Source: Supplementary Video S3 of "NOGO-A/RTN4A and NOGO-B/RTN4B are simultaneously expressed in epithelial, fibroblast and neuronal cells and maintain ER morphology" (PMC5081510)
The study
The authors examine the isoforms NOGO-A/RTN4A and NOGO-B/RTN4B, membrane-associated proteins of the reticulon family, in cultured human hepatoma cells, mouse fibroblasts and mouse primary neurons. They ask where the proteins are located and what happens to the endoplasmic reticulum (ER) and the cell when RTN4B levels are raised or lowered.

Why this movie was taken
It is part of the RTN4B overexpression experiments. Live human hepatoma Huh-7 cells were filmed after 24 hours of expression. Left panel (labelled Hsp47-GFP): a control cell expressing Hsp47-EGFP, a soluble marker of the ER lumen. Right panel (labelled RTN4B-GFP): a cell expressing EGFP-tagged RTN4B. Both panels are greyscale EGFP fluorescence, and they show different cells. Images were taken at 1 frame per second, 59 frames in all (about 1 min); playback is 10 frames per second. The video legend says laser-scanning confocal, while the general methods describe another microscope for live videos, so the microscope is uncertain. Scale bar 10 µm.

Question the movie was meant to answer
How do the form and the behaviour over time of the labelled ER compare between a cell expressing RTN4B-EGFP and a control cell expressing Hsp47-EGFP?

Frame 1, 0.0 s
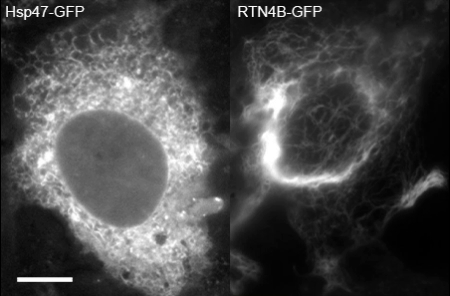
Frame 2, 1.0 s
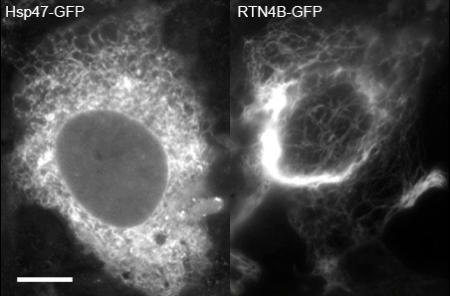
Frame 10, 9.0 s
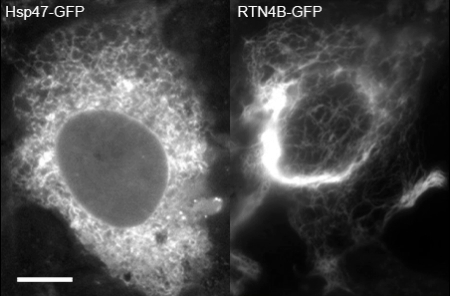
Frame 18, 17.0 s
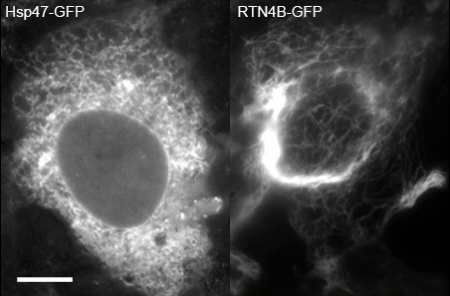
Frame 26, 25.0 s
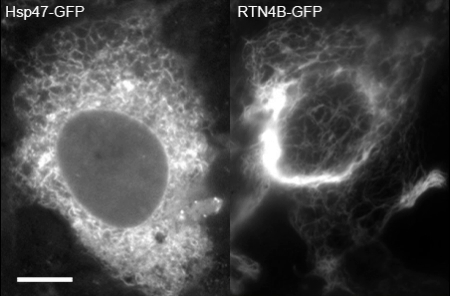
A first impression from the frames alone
RTN4B-labelled ER bends locally but keeps its connections for a minute, while the control ER rewires. Seen: RTN4B strands over the nucleus and in the edge bundle can be matched from 0 to 58 s, whereas many control polygons cannot be matched after about 8 s. The strands still bend slightly, so they are not rigidly frozen. Inference: excess RTN4B may suppress making and breaking of junctions more than lateral wobble, which would point to stabilised junctions, loss of microtubule-driven extension or fewer fusion events, and not simply to stiffness. One cell per condition and different markers limit the claim.

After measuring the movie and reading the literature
RTN4B cell's ER both bends and rewires slowly
In the one filmed cell overproducing the membrane-shaping protein RTN4B, the labelled endoplasmic reticulum changes much more slowly than in the one control cell, and its bending is reduced at least as much as its rewiring, so the movie gives no support to the idea that only the connections are frozen.

What cannot be tested comes first. The movie holds one RTN4B-EGFP cell and one control cell with a different marker, and it is the paper's only live film; S4 is electron tomography and the other legends describe EM. Cause and mechanism are therefore untested.

The endoplasmic reticulum normally bends, slides, sprouts and fuses. The first reader saw that RTN4B strands could be followed for a minute while control polygons were lost within seconds, and proposed that RTN4B blocks junction turnover more than bending.

The contrast is real. At 56 s, fine-structure correlation is 0.83-0.97 in five of five RTN4B regions and 0.46-0.59 in four of four control cytoplasmic regions. After adding noise to the cleaner RTN4B panel, 67-81% of its skeleton still overlaps, above chance, against 25-29% in control; junctions show the same order up to 44 s and, less cleanly, at 56 s. Drift and fading do not explain it.

The description needs two corrections. Three apparent network changes are visible in the RTN4B cell, although overlapping layers could mimic each. And bending is reduced: apparent displacement in 1 s is 0.11-0.21 px in four of four RTN4B regions, against 0.32-0.37 px in three of three control regions.

The interpretation predicts that displacement falls less than the change that local warping cannot remove. The opposite was measured: over 4-32 s, displacement variance is 5-17 fold lower and residual change 4-13 fold lower, and in four of four regions displacement fell slightly more. At equal total change the recoverable share is alike, 0.34-0.44 against 0.36-0.40.

This test is coarse. In synthetic mixtures, pure rewiring gives a share of 0.28-0.35 and pure wobble 0.55-0.84, but intermediate mixtures with fine wobble overlap, and rewiring alone creates apparent displacement. Two measures lean towards the first reader: at matched change RTN4B displacement is 20-30% larger, and junctions persist slightly more at matched skeleton overlap. Thus a strong selective effect is not supported, a weak one is not excluded, and exact proportionality is not shown.

I conclude that both bending and rewiring are strongly slowed in this cell, roughly 8-24 fold by region. Marker differences, a rounded cell state or an unequal true frame interval (microscope descriptions conflict) could contribute.

The paper already calls these tubules non-motile and immobilised, without quantifying it in what I read. The nearest outside paper, on Rtn4a, already proposes reduced junction formation or stabilised tubules. What remains new is a small, single-pair measurement.

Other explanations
1. Selective block of junction turnover with wobble spared (first reader): predicts a higher recoverable share and little fall in displacement. Neither is seen in 4 of 4 regions; a weak selective component remains possible. 0.1.
2. Marker or region effect: lumenal Hsp47 shows all ER including dense sheet-like parts, RTN4B favours tubules and sheet edges; strands over the nucleus and bundles may be quieter anyway. Against: the outer top and bottom meshes are slow too. The bottom mesh is the least slowed (4-6 fold), so region does matter. 0.35 as contributor.
3. Altered state of a rounded, highly expressing cell (Fig. 5A; lower cell number after 24 h, Fig. 6D). Cannot be separated. 0.4 as contributor.
4. Wrong or unequal true frame interval: would imitate uniform slowing; legend and Methods name different microscopes. Similar fading per frame is only weak evidence against. 0.1.
5. Noise or compression: noise tested and rejected; compression freezes dark background (87% identical pixels) and may slightly flatter dim RTN4B areas. 0.05.

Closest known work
Nearest: PMC5081510 (source, passages read): same cells; already reports non-motile, immobilised tubules. Left as new: only a numerical estimate in one pair of cells that bending as well as rewiring is reduced.
PMC5021524 (opened, passages): U2OS cells with Rtn4a overexpression, live, three-time-point overlays; unbranched tubules and fast fragments at high level; proposes failure to form junctions, or stabilisation by Rtn oligomers. Same mechanism idea as the first reader; different isoform and cell.
PMC6876568 (opened, passages): fly Rtnl1 in COS-7 gives constriction, fission and altered dynamics, tending to fragmentation.
PMC6742417 (opened, passages): RTN4a overexpression stabilises lumenal nanodomains along tubules; different scale.
PMC8355327 (opened, passages): measures transverse motion of established tubules in normal cells; no RTN4B in the passages read.
Shibata 2008 (immobile reticulon oligomers) seen only as a citation there; not opened.

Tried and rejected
Drift, repeated frames, fading and the dim first frame as causes: rejected. Control noise: rejected. First skeleton script failed on a library argument, rerun as a check. Warped correlation alone was dropped as evidence, because warping unrelated frames also raises correlation from 0.03 to 0.47; and the earlier two-class control was too simple, so mixtures were run, which lowered confidence in exact proportionality. Noise-only pairs give a recoverable share of 0.15-0.17, so the low RTN4B shares at lags 1-4 s are partly noise and were not used. Eight searches showed no title or opening that separates junction turnover from bending under RTN4B.

